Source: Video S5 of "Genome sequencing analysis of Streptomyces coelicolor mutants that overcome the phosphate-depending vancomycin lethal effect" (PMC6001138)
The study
The author selects spontaneous mutants of the filamentous bacterium Streptomyces coelicolor that grow under vancomycin conditions in which inorganic phosphate makes the parent strain sensitive, looks for their mutations, and compares their phenotypes.

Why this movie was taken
It is one of six matching films of two parental strains (W1, W2) and four mutants (L1, L2, L4, L5). This one shows L4, selected from W2 (strain M145 carrying the vanJ promoter-neo reporter plasmid pHJH4) on kanamycin plus a low vancomycin dose. Spores were loaded into a CellASIC ONIX B04A microfluidic plate with liquid TSB medium flowing constantly and no vancomycin added. Single panel, greyscale transmitted light (called phase-contrast in the text, bright field in the caption), 100x objective; there is no fluorescent marker. One image every 10 min for 20 h (121 frames), played at 4 frames per second. No printed clock or scale bar is visible in the first and last frames.

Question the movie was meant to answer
How do spores of this mutant develop and grow over 20 h without the antibiotic?

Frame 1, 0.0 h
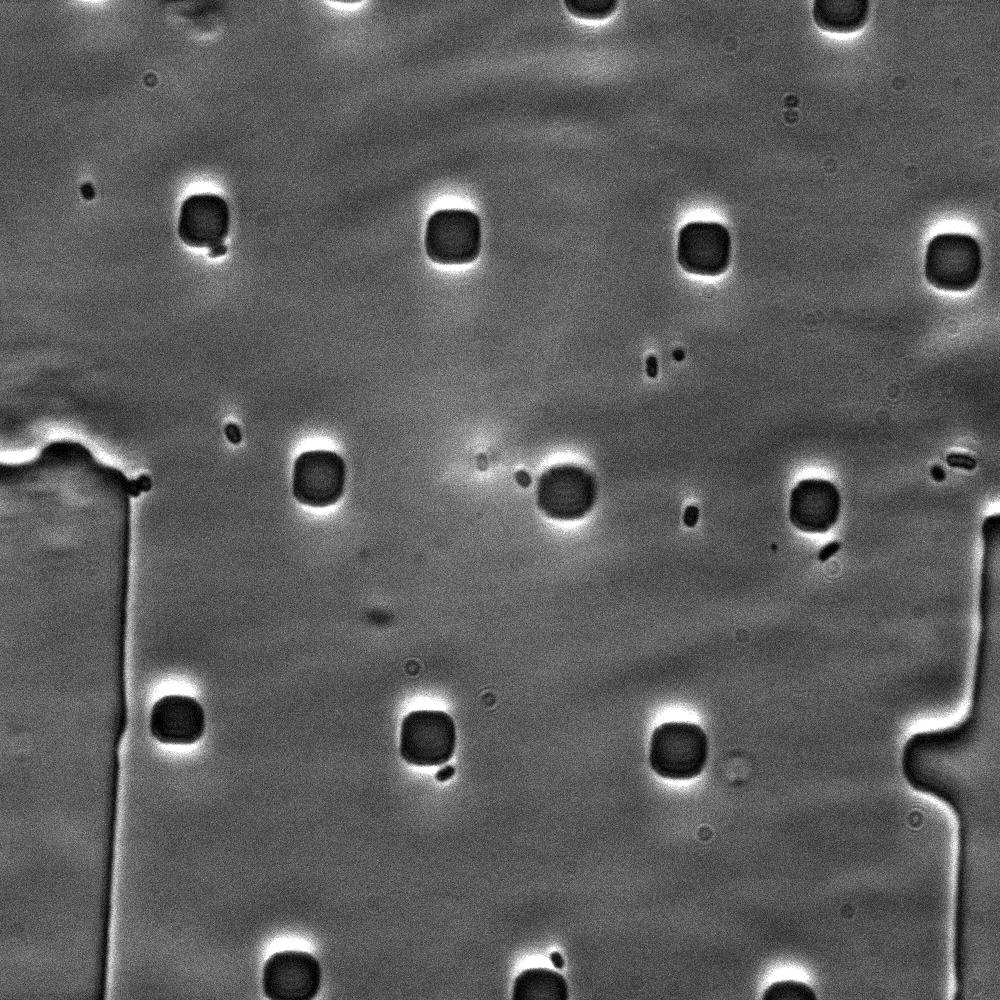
The system is a scattered population of *Streptomyces coelicolor* L4 spores, held in a shallow flow chamber between square support posts that belong to the device. Each spore is a resting cell with a thick wall, compact chromosome and stored trehalose. In *Streptomyces* generally, water and nutrients wake it: the spore rehydrates, darkens in phase contrast, swells, and sends out one or more germ tubes. Each tube then elongates at its tip, where DivIVA gathers the wall-building machinery. Branches arise from new tips along the side walls, and sparse cross-walls leave long multigenomic compartments, producing a mycelium.

Vancomycin blocks wall assembly by binding the D-Ala-D-Ala ends of peptidoglycan precursors. L4 was selected under that stress, so growth in drug-free TSB asks whether its mutations alter germination, tip growth or branching even without the antibiotic.

For now the cells are at the starting line. About a dozen short, compact bodies lie singly or in pairs, some lodged against posts or the chamber wall, and none shows a clear germ tube. The pairs and slightly elongated bodies are probably spores still joined from their parent chain. Most look dark rather than refractile, so rehydration may already have begun, although focus affects this contrast.

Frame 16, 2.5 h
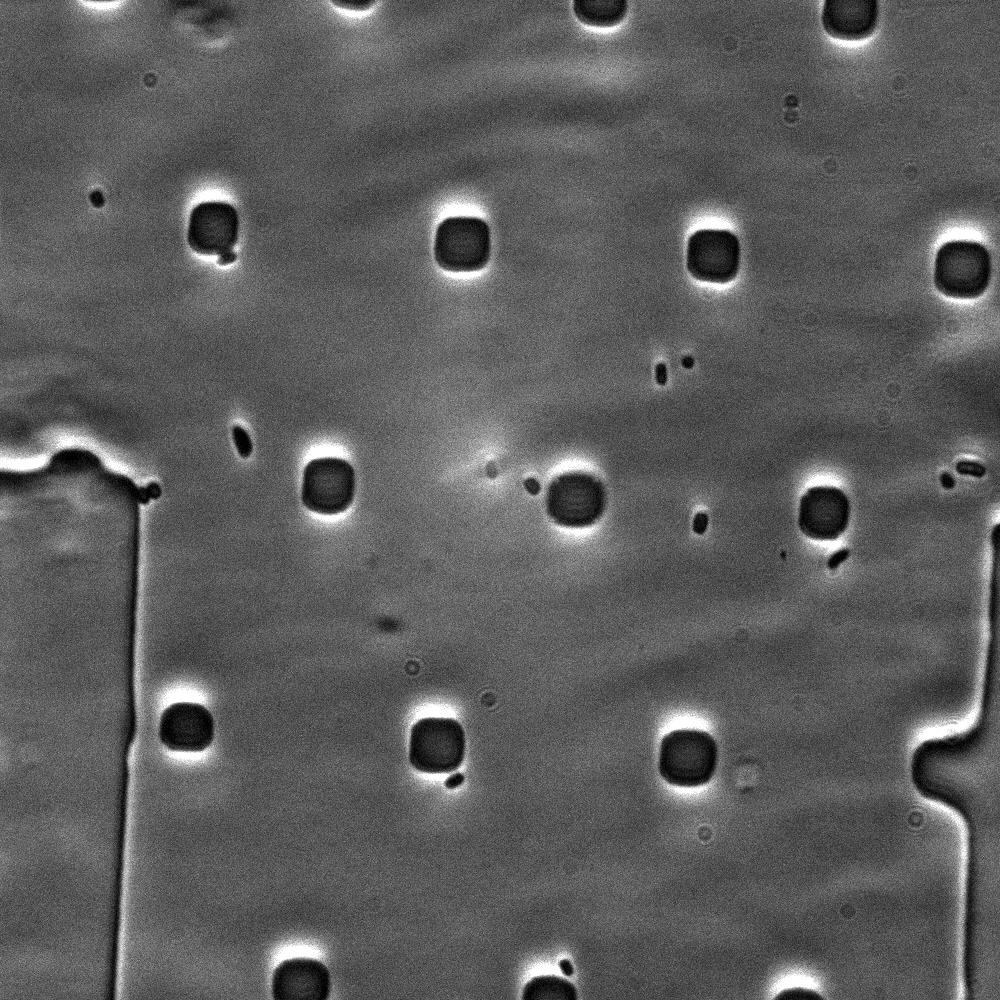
One spore, lying alone between the left chamber wall and the nearest post, has left dormancy ahead of the rest. It lengthens by a little over half, almost all of it after the first hour, while its width hardly changes (about 6% more), and one end tapers. Growth along one axis fits outgrowth better than simple osmotic swelling, which would widen the spore too: metabolism has probably restarted on stored trehalose and then the medium, and new peptidoglycan is probably being inserted near one pole, where a germ tube would form. Any even swelling may have happened before the film began. No narrow tube is distinct yet, so polarised tip growth is still a guess.

The other spores, including the joined pairs and those against posts, keep the same size and shape. Since they share the same flowing medium, the difference probably lies within each spore, such as its wall, reserves or maturity; asynchronous germination is common in *Streptomyces*. Their unchanged size also shows that being dark at the start did not mean they were about to grow.

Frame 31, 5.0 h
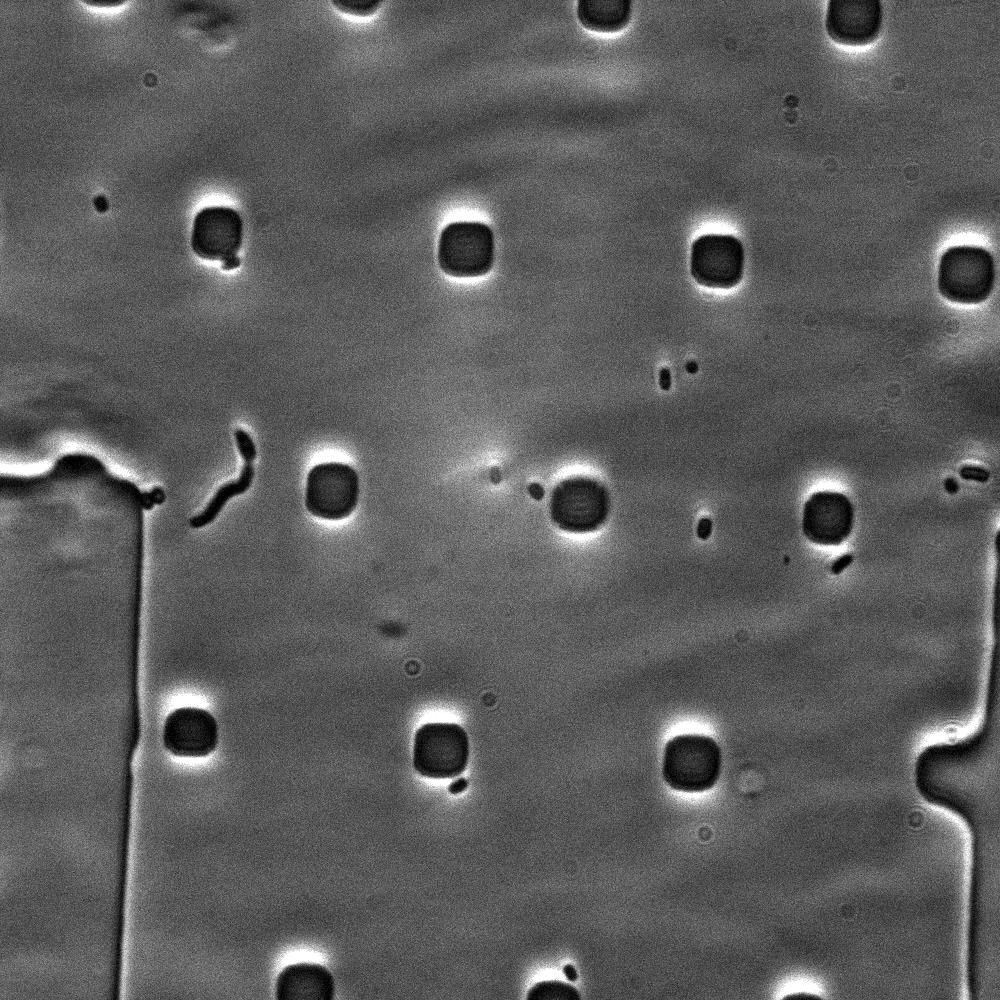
The early spore has now germinated: it sends a single germ tube from its lower pole, and the new cell grows by polarised tip extension, as I guessed earlier. A small nub appears at that pole around 3.0 h and becomes a distinct outgrowth by 3.3 h, joined to the spore by a narrow neck. The tube then lengthens at a roughly steady pace to two to three spore lengths. Its bend stays near the spore while length is added beyond it, as expected if DivIVA recruits wall synthesis to the tip and the older wall stays rigid. The neck is probably where the tube squeezed through a local opening in the thick spore wall.

The tip turns toward the chamber wall, perhaps from uneven wall insertion or flow. The spore body hardly enlarges, so growth has moved into the tube; no branch or second tube is visible. The remaining spores still show no outgrowth, so germination is very uneven in this field.

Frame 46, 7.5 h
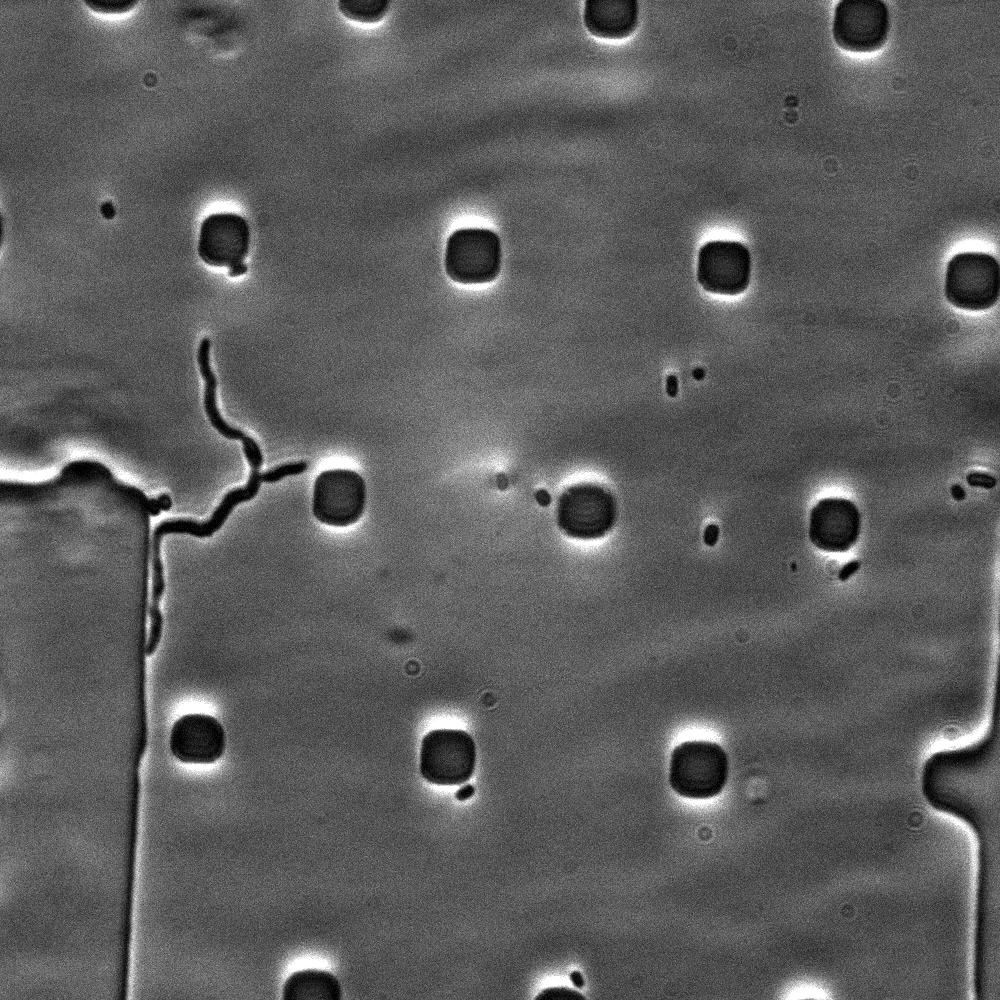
The germinated spore is becoming a small mycelium by adding growing tips. Its upper pole shows a nub at 5.3 h and a clear second germ tube by 5.8 h, so both poles could set up a polarity site, one about two hours after the other. By 6.7 h a third outgrowth emerges beside the neck, probably a lateral branch from the base of the first tube, where DivIVA would have gathered on older side wall; a third germ tube from the spore's edge is also possible.

The first tip keeps extending, meets the chamber wall near 5.8 h, and turns along it without an obvious stall. The barrier probably deflects the soft, newly made apex while the stiffer wall behind holds its bends. The three tips advance at roughly similar speeds, so total hyphal length more than triples mainly because tips are added. The other spores still show no outgrowth.

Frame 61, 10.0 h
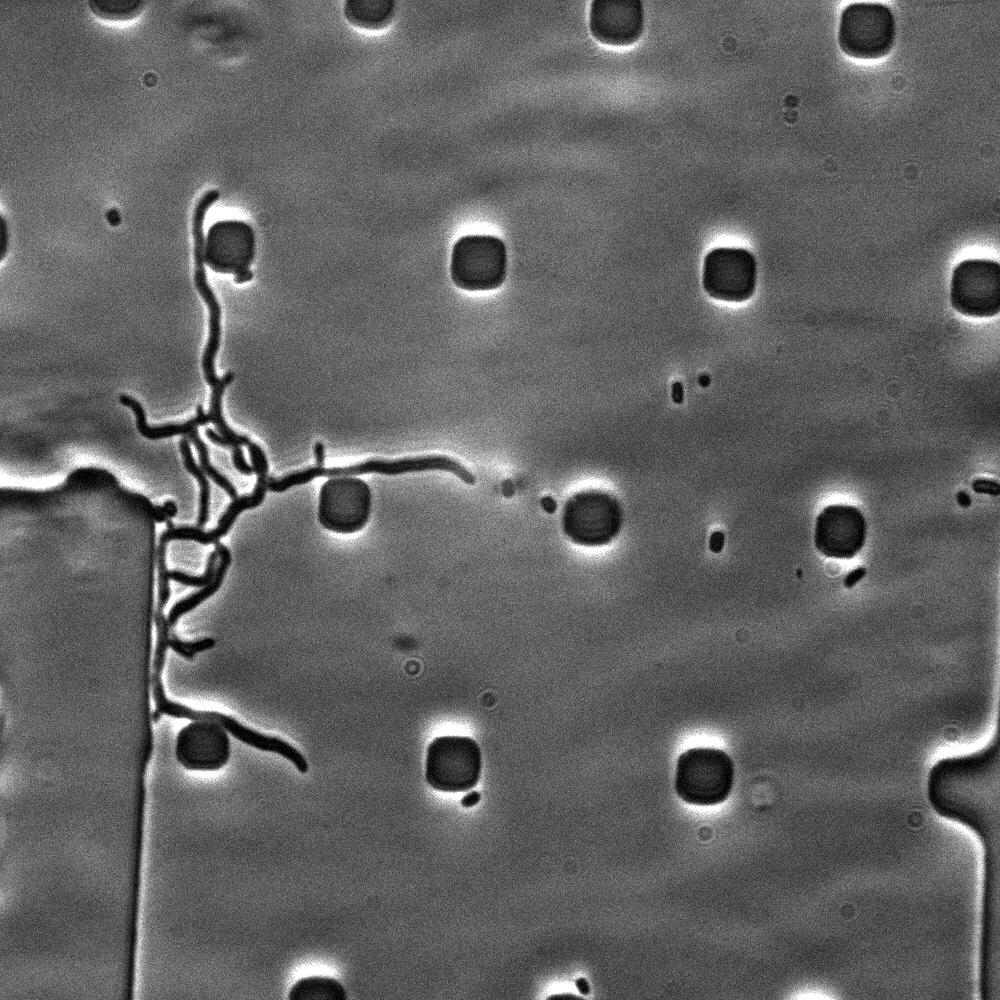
The young mycelium has shifted from extending three leading tips to branching along its older walls, so hyphal length again more than triples in 2.5 h. The first side branches appear by 8.0 h, near the base of the upper hypha and at the bend of the lower one. More follow from older wall, then from the wall-hugging hypha by 8.7-9.2 h and the right-hand hypha by about 10 h. Each arises well behind a tip. In *Streptomyces*, growing tips shed small DivIVA clusters that later mature into branch sites (PMC3297577), which probably explains the delay. Every new tip multiplies wall-synthesis capacity, and this is the main source of the near-exponential growth.

The leading tips do not slow as branches form; the upper and right-hand ones speed up by roughly a third to a half. The lengthening hypha behind each tip can probably supply it with more wall precursor. The lower one leaves the chamber wall around 8.3 h and passes the post, so the barrier guided it without trapping it. Branches fill the centre and touch neighbouring hyphae; contact alone does not show fusion. The other spores remain unchanged.

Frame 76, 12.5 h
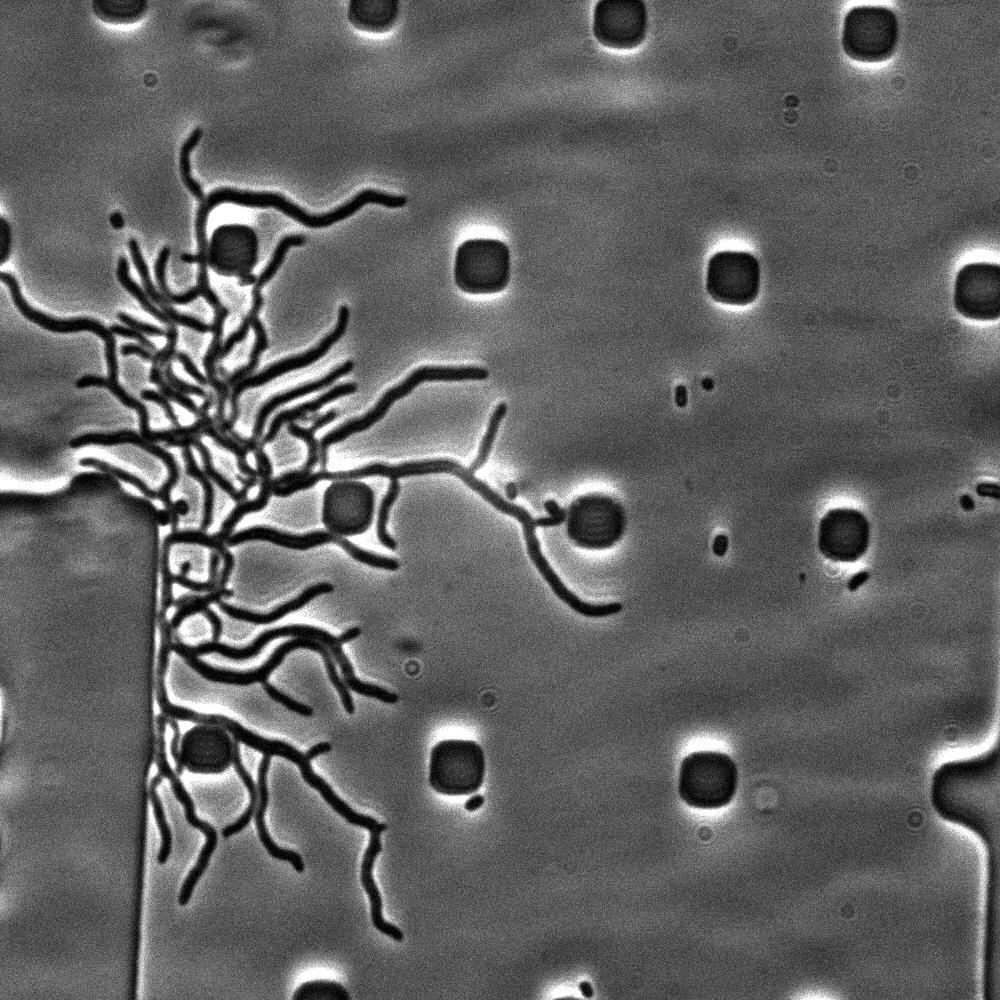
The mycelium has gone from branching in a few places to branching almost everywhere, so tip number rises severalfold and total length nearly quadruples. Buds appear along the upper hypha from 10.8 h, then on their own daughters by about 11.7-12.0 h. Older wall thus keeps producing new growth sites, probably from DivIVA clusters left behind by tips.

The upper, right-hand and lower leading tips each add about the same length, and so does the long branch growing left. A branch tip therefore reaches full speed, and the crowded centre is not visibly starving its edge, as expected under constant medium flow.

Branches emerge on the outer side of the bend in the upper hypha, where it rounds the post, and of the right-hand hypha, both by 11.7 h. Branches on the outer side of curved hyphae have been reported in *Streptomyces*, and in *Bacillus subtilis* DivIVA gathers on inwardly curved membrane (PMC3297577), so wall curvature may explain these sites. Most new hyphae head outward into open medium.

The remaining spores stay unchanged, even those the right-hand hypha reaches, so a growing neighbour has not visibly triggered their germination.

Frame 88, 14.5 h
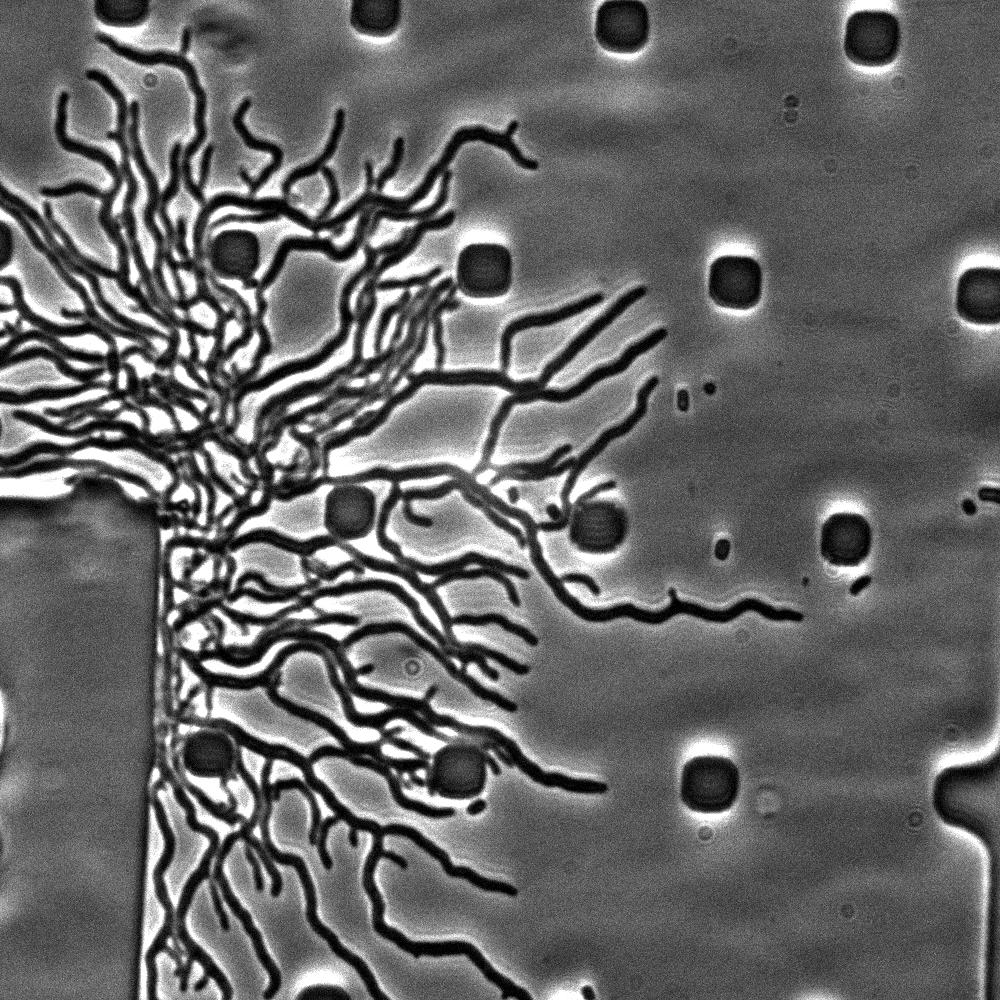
The mycelium keeps growing through tip number rather than tip speed: the right-hand leading hypha advances at a nearly constant pace, while new branches at least double the visible hyphal length. That is an undercount, because many left-growing hyphae and some lower ones leave the field. Apical wall synthesis is still not visibly limited, even with a crowded network behind the tips.

Hyphae now meet often. Above the centre, two tips converge near 13.2 h and continue past each other; farther right, a branch contacts a neighbouring hypha near 12.8 h, and growth continues beyond the junction. Contact therefore does not stop extension, and I see no evidence of fusion. Toward the upper right, many branches run side by side as a dense bundle, probably guided by existing hyphae and crowding.

Branch position also varies more: by 14.5 h the upper right leader forks just behind its apex, perhaps from a DivIVA cluster split off nearby. Spores in open medium remain dormant-looking; the one at the upper left is lost among hyphae.

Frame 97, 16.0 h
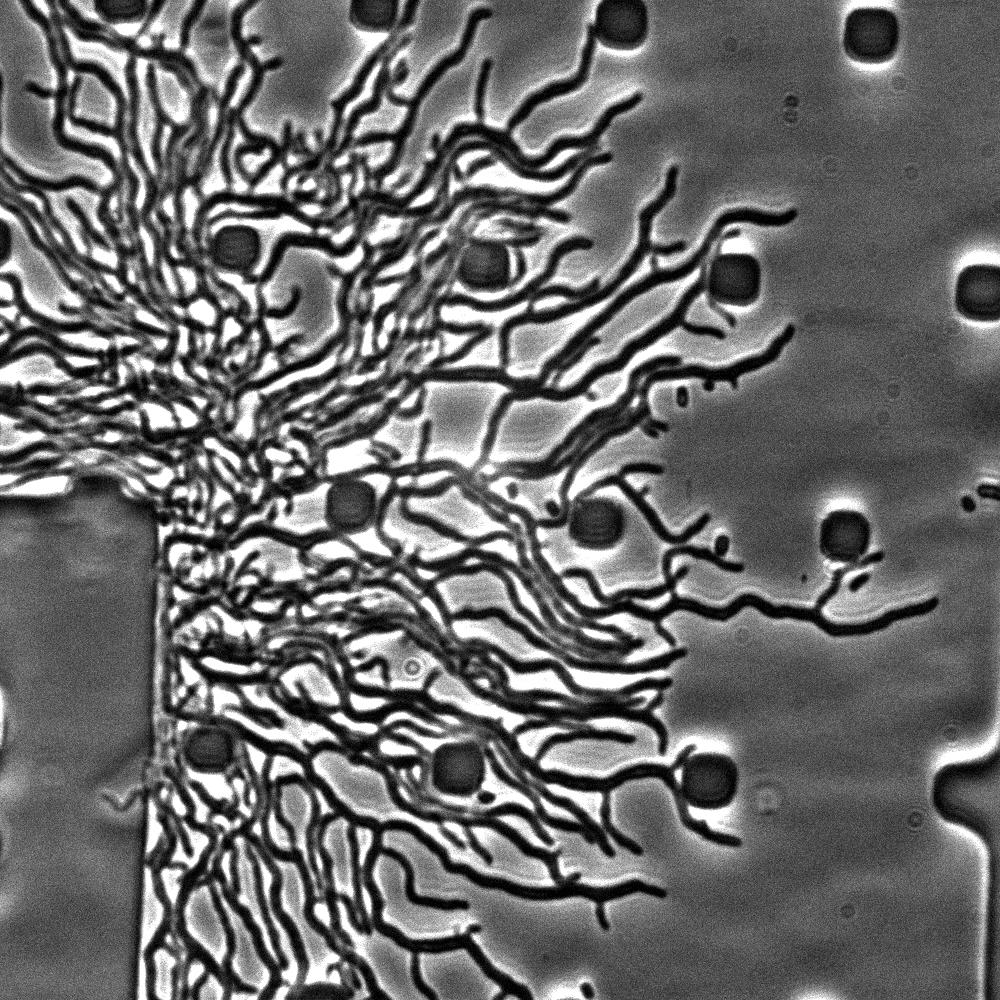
The mycelium now fills in behind its edge while its leading tips still advance. The right-hand leader extends at an almost constant pace, so tip wall synthesis still shows no limit, and at about 15.0 h it too branches just behind its apex. The fork noted just behind the upper right apex has become two hyphae of similar length, so both apices held working growth machinery, consistent with a split DivIVA cluster.

Two other leading hyphae reach posts near 15.3 h. The lower one bends around its post and emerges beyond it by about 15.7 h, and another passes above its post, so obstacles redirect growth without arresting it. Behind them, branches track older hyphae into parallel bundles. Overlapping strands in the centre suggest growth in depth.

The mycelium also begins to enter a gap under the left chamber wall. A faint loop pushes past the wall's edge at about 15.5 h and by 16.0 h has become a thin, wavy strand, probably a hypha. From 15.8 h a faint outline surrounds it and spreads to either side, which suggests that the device is separating locally from the glass.

The other visible spores remain ungerminated, even where hyphae touch them; one is nudged aside beside the lower post.

